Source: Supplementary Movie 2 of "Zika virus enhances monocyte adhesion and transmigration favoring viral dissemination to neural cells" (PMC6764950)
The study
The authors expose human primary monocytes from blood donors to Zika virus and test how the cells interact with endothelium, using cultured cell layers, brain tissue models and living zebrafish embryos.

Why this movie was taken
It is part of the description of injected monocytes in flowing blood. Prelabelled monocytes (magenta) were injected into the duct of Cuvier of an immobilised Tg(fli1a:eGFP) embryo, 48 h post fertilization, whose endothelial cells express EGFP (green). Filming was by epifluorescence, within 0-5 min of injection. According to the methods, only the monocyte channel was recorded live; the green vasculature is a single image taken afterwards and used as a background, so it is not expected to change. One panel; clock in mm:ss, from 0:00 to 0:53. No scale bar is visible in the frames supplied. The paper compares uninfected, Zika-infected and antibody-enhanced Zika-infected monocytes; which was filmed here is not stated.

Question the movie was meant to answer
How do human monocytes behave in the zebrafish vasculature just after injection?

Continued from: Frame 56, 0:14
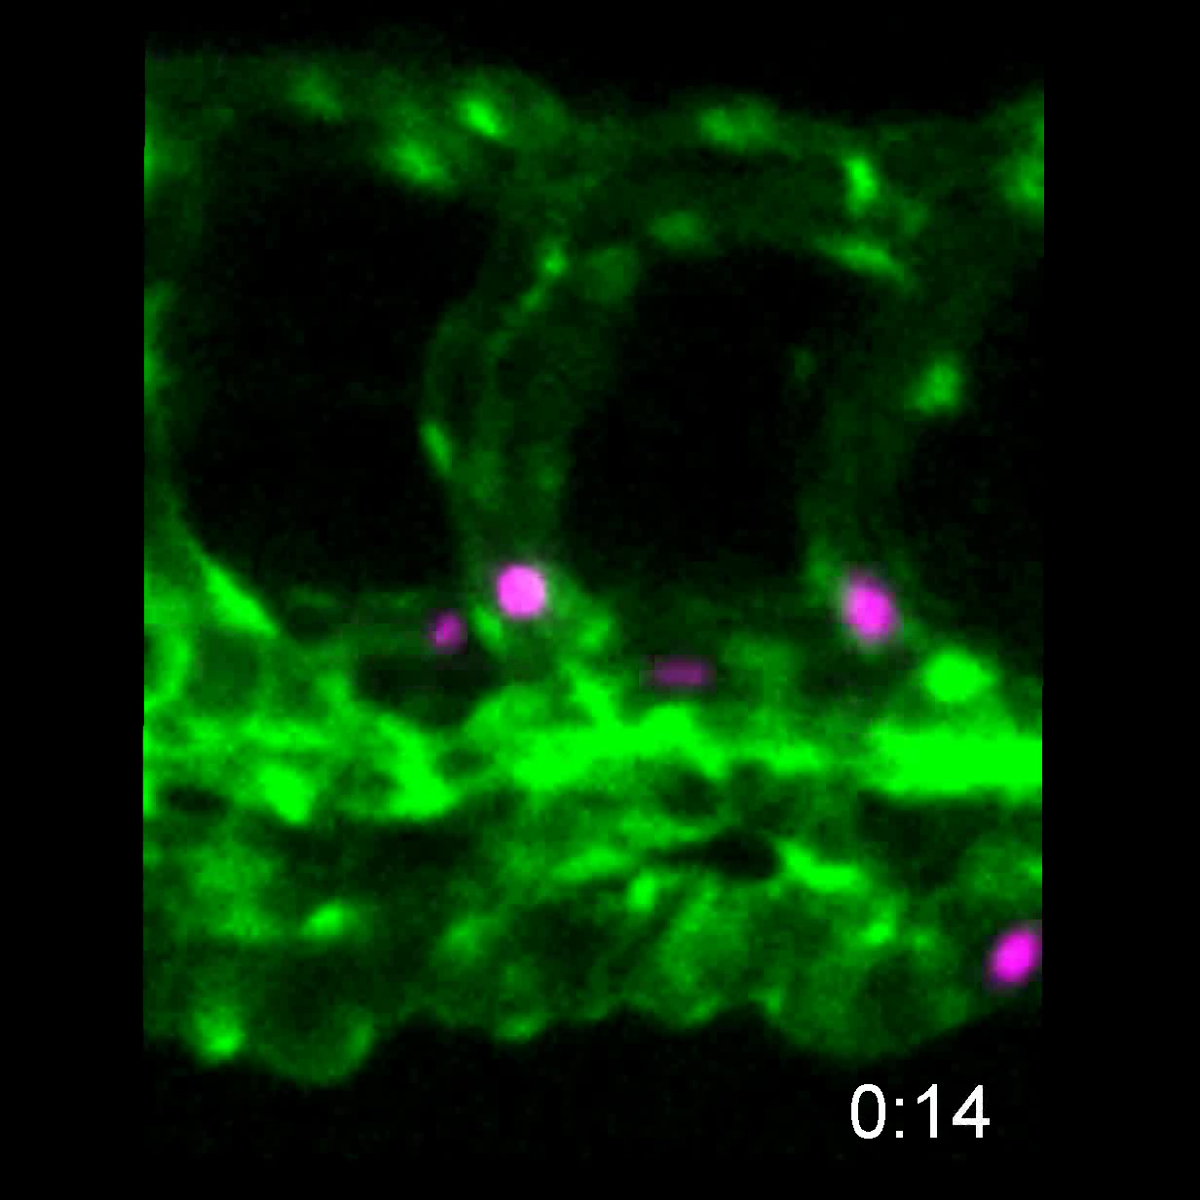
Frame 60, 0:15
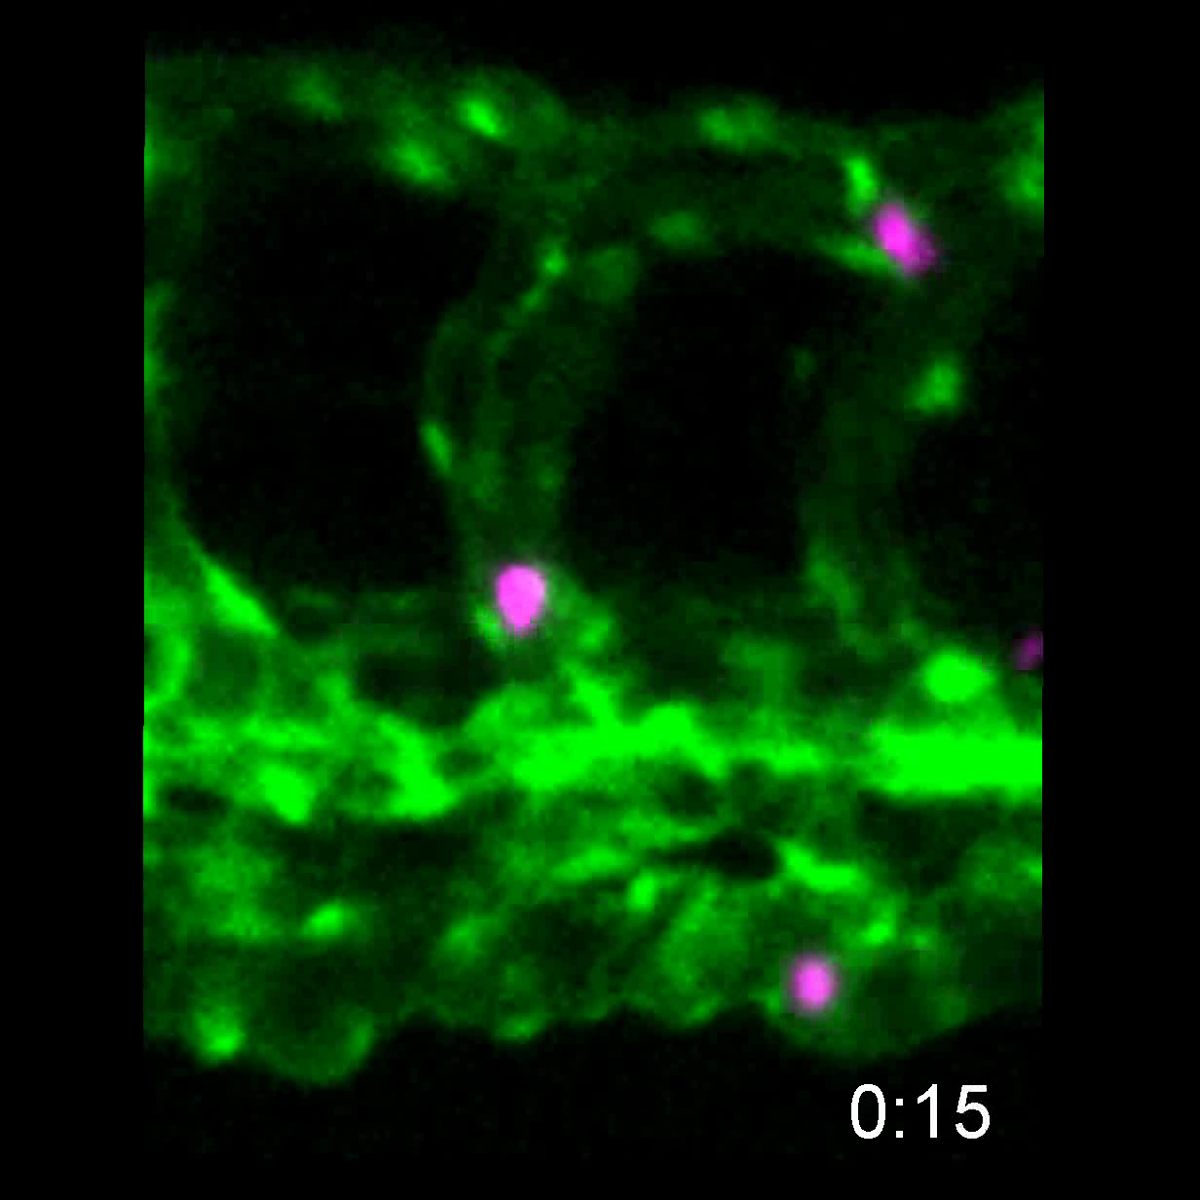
Blood is driving labelled monocytes through both branches of the tail circuit, while the third stays held for about five seconds. The cell seen at the next intersegmental root climbs that vessel and reaches the dorsal longitudinal vessel within a second. So this artery-fed branch is perfused and can pass a monocyte, which weakens wedging as the reason for the third cell's arrest, though its own vessel may be narrower or poorly perfused.

Along the ventral edge, another monocyte travels over half an intersegmental spacing, roughly 35–45 µm, opposite to the arterial stream. This supports headward venous return without capture. Both cells speed up mid-interval and slow at the end, consistent with a shared heartbeat.

A small, dim labelled body drifts up to the held cell and merges with its ventral side just as the cell becomes teardrop-shaped. The tail is therefore probably an attached fragment or overlapping cell, although shear deformation remains possible. Another dim body continues tailward.

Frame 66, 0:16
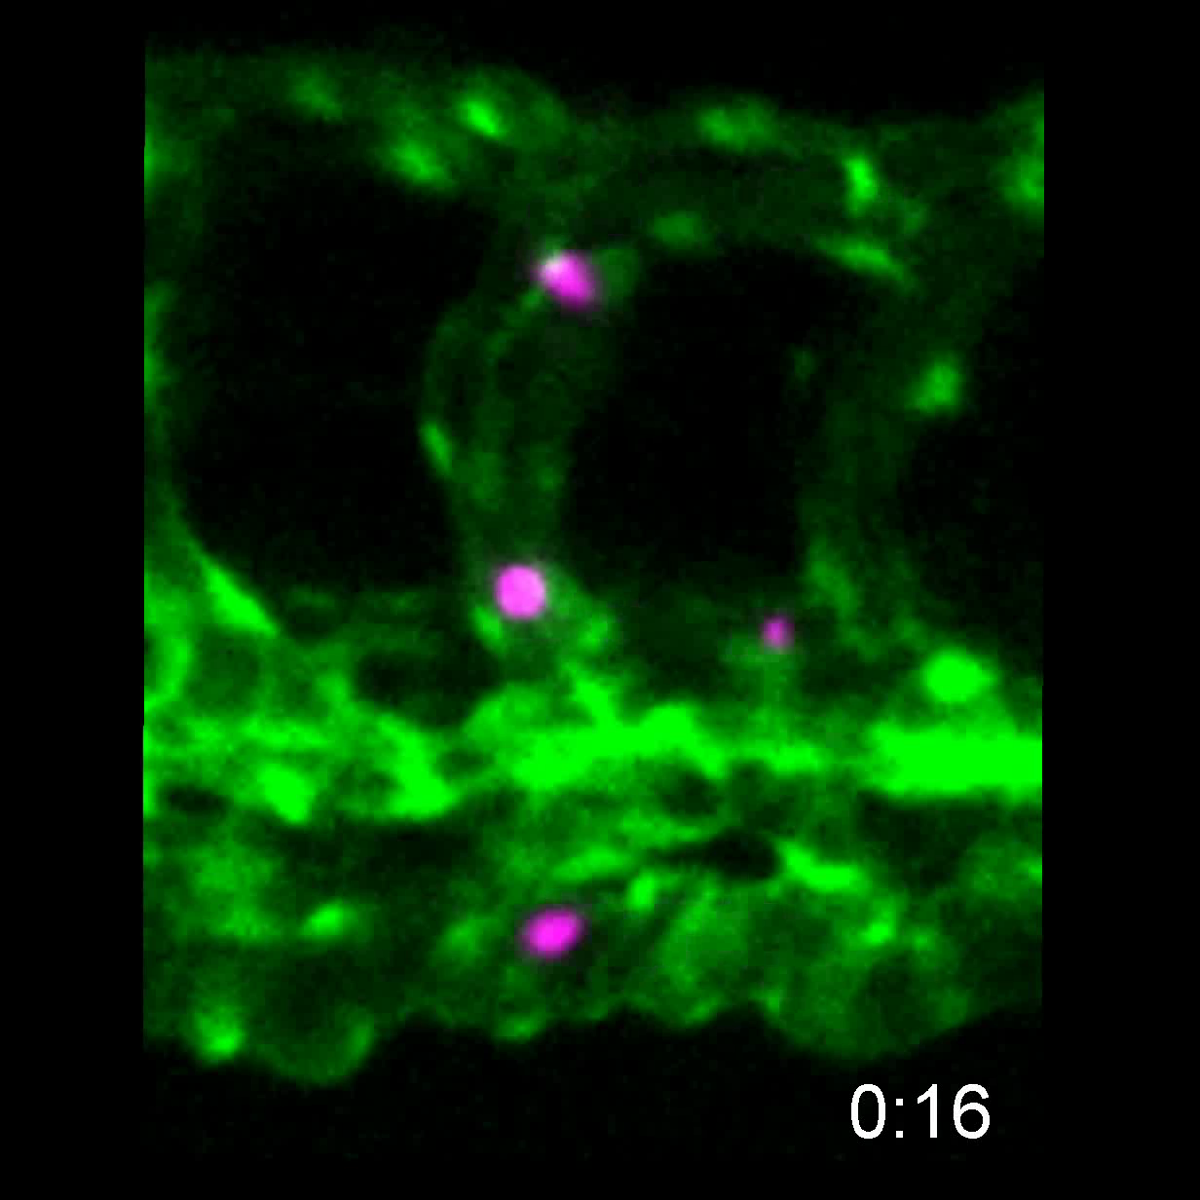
The tail circuit now carries a monocyte up one intersegmental vessel, headward along the dorsal longitudinal vessel and into the top of the next, above the held third cell. It covers nearly one intersegmental spacing in about 0.75 s, turns ventrally, then stalls for perhaps half a second, too briefly to distinguish capture from a pause. The turn suggests ventral flow in this vessel, which is hard to square with the third cell being wedged there by arterial inflow. Left and right vessels overlapping in projection, or flow stalled by a plug below, could reconcile them.

The third cell holds its place and is round again after the dim body separates from it and moves tailward in steps. Its teardrop shape was therefore overlap or brief attachment, not lasting shear deformation.

The plexus monocyte glides headward at a steadier 30–45 µm/s on the assumed somite size. That fits a pulse damped on the venous side, and the cell is not captured.

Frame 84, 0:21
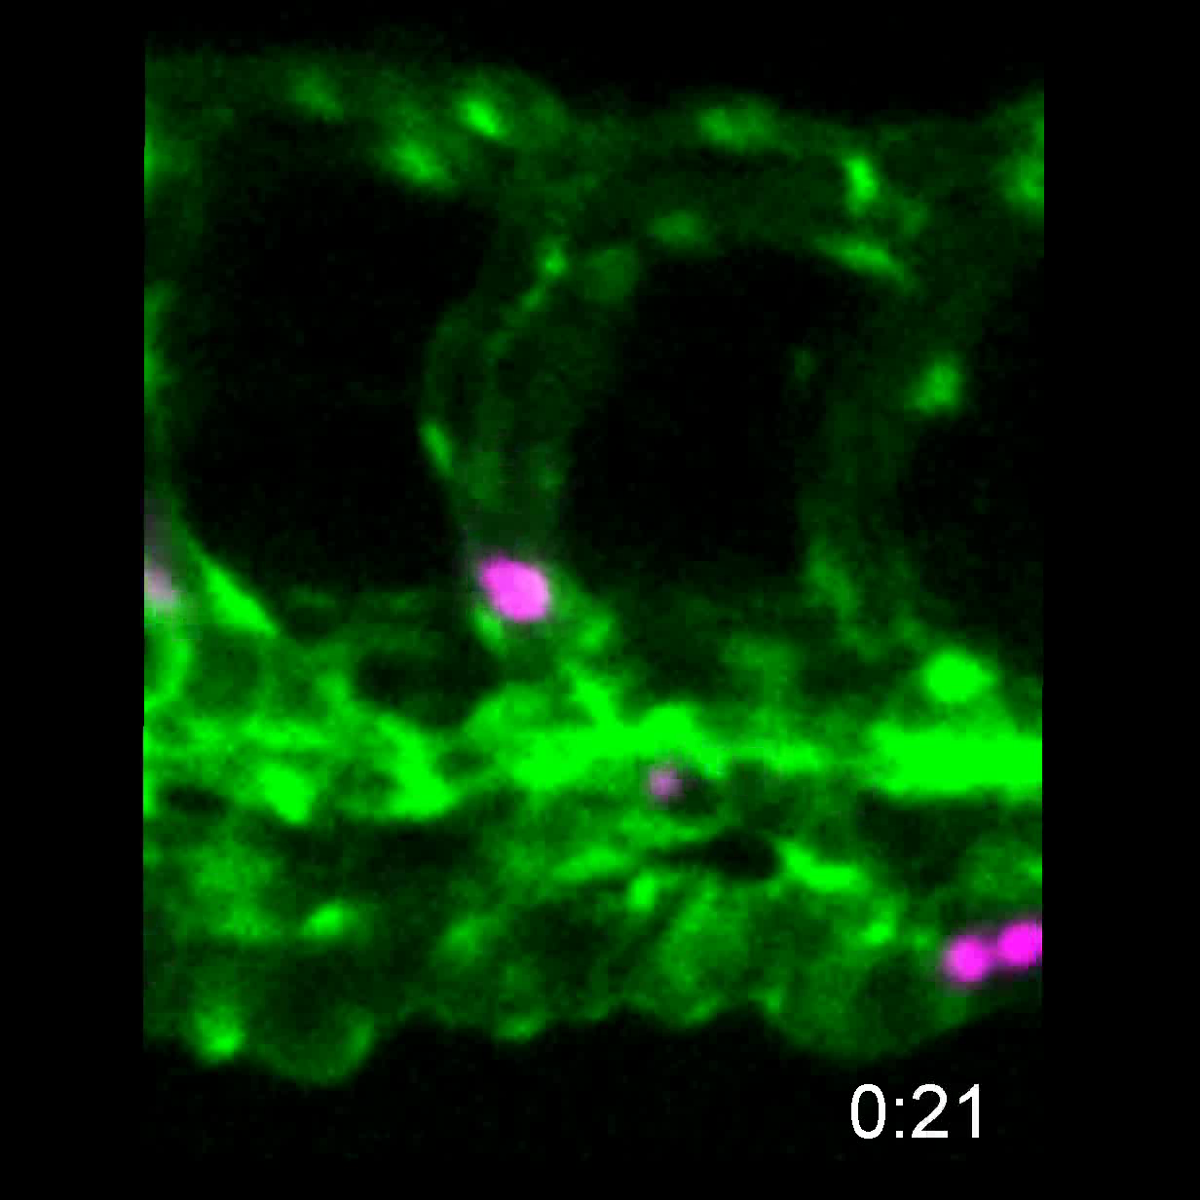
The held third monocyte is no longer alone: the fourth, which can be followed without a break down the same intersegmental outline, reaches it at about 0:19 and ends up overlapping it. The fourth has therefore climbed one intersegmental vessel, crossed dorsally and descended the next within about five seconds. It slows from roughly 30 to under 10 µm/s on the assumed somite size, steps ventrally again, then nearly stops. That fits rolling on endothelium, or inflow stalling above a plug, with rotation unresolved. Intersegmental vessels commonly pass through a transient link to both artery and vein (PMC6737902), which could let blood descend toward this mouth. Because the pair sink into one oval outline rather than stacking end to end, they probably lie at different depths, in overlapping vessels or side by side. Contact between them is unproven. The third cell, now held for about eleven seconds, has not moved or visibly spread.

Elsewhere cells still pass. The dim body climbs the next intersegmental vessel and probably leaves tailward along the dorsal vessel, so cells leave this branch in both directions. A similar one appears just below the artery and drifts headward, slowing sharply, probably in an upper venous channel. The plexus monocyte speeds up from about 20 to 60 µm/s and leaves headward, so my "steadier" venous flow was overstated. A touching pair then enters the plexus from the tailward side, possibly a doublet.

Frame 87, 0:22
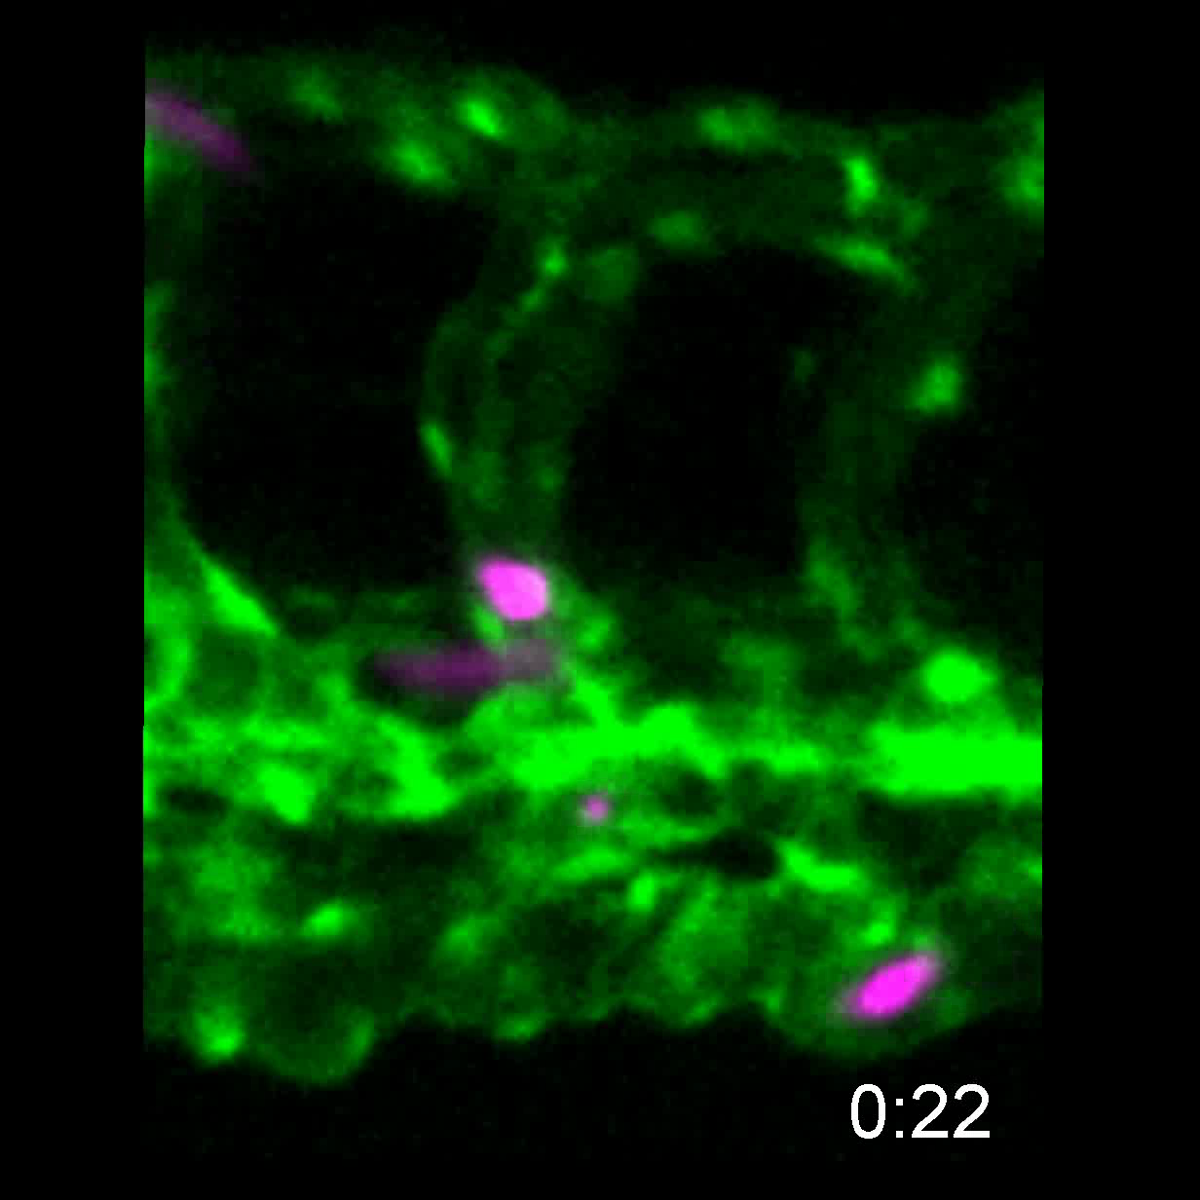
A fresh heartbeat appears to drive this segment while the held pair stays put. A dim labelled cell shoots up the intersegmental vessel at the headward end, slows sharply, then accelerates headward into the dorsal longitudinal vessel. In that last quarter second an incoming arterial monocyte covers nearly one intersegmental spacing, over 200 µm/s on the assumed somite size, and the plexus pair speeds up too. Shared surges after a lull point to the heart rather than independent adhesion.

The arterial cell streaks just ventral to the held monocytes without visibly shifting them, so their stop, about twelve seconds for the third cell, survives brisk flow nearby. Adhesion and wedging both remain possible.

The plexus pair travels together and tilts ventrally, probably along a curving channel, supporting a true doublet; its lobes blur together as it accelerates. The small body beneath the artery instead slows to a near stop while the others surge, suggesting a brief tether or a poorly perfused side channel.

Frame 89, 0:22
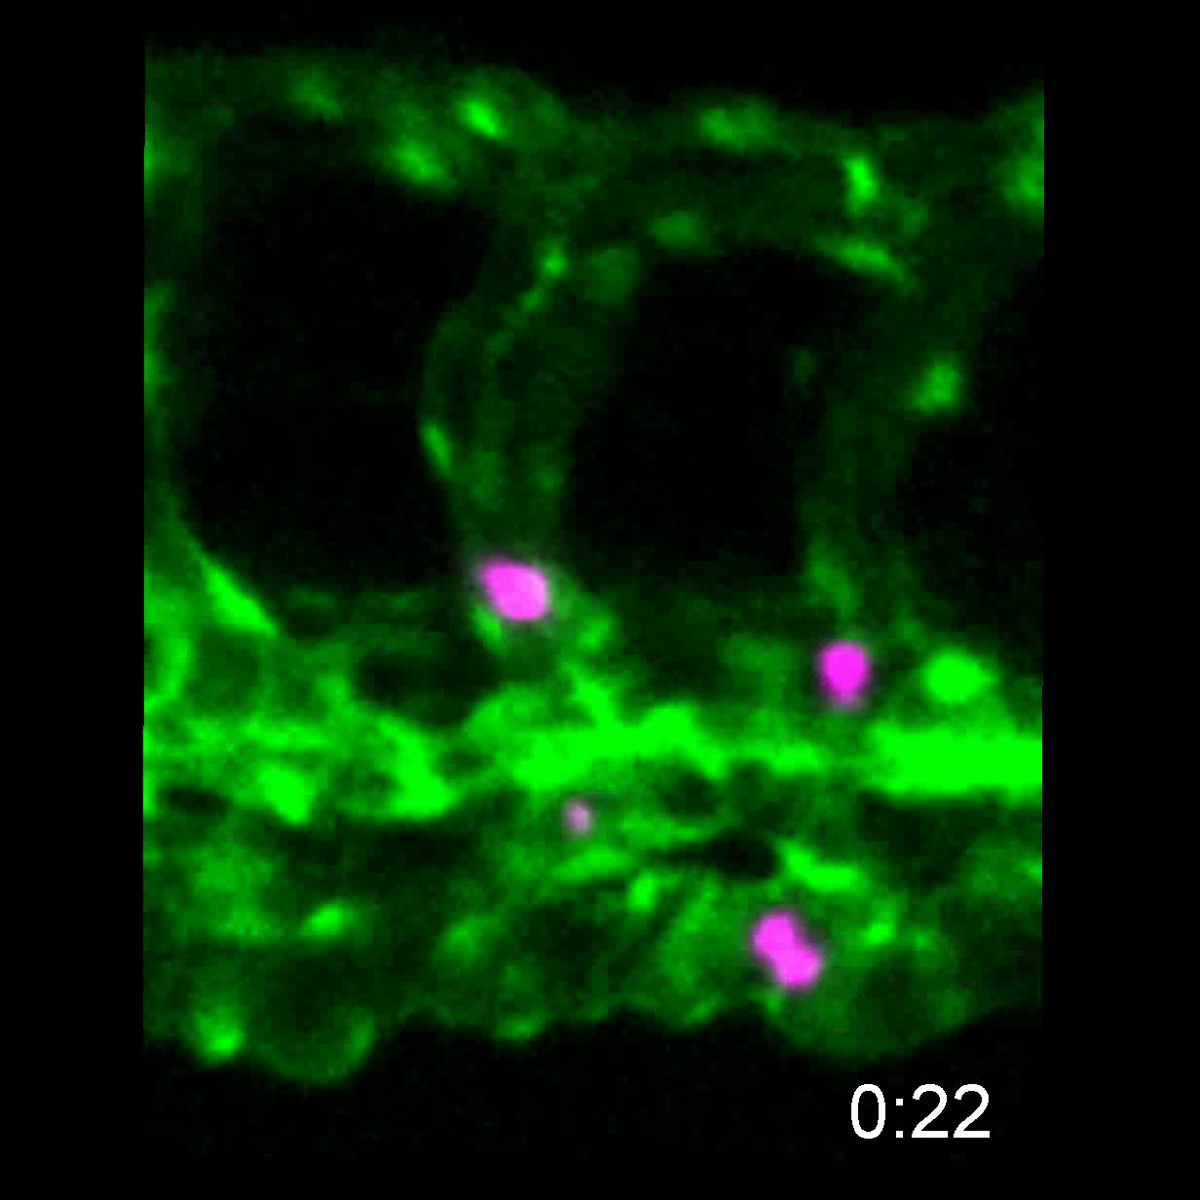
The heartbeat's surge is fading, and the monocytes in both vessels slow as it does. The arterial monocyte passes the held pair and covers about four-fifths of an intersegmental spacing in a quarter second, then only a third in the next, or roughly 220 then 90 µm/s on the assumed somite size. It sharpens into a compact cell below the next intersegmental root; a lull explains this without capture.

The plexus monocytes continue headward and now dorsally, probably along a curving venous channel. They nearly part into two round cells, then overlap as the leader slows more than its follower. That weakens my case for a firmly joined doublet, though a loose tether or rotation in depth remains possible.

The small body beneath the artery shifts about 4 µm headward and nearly stops again, so it is not firmly anchored; a weakly perfused channel fits better. The held pair stays put, and the dim dorsal cell has left headward.

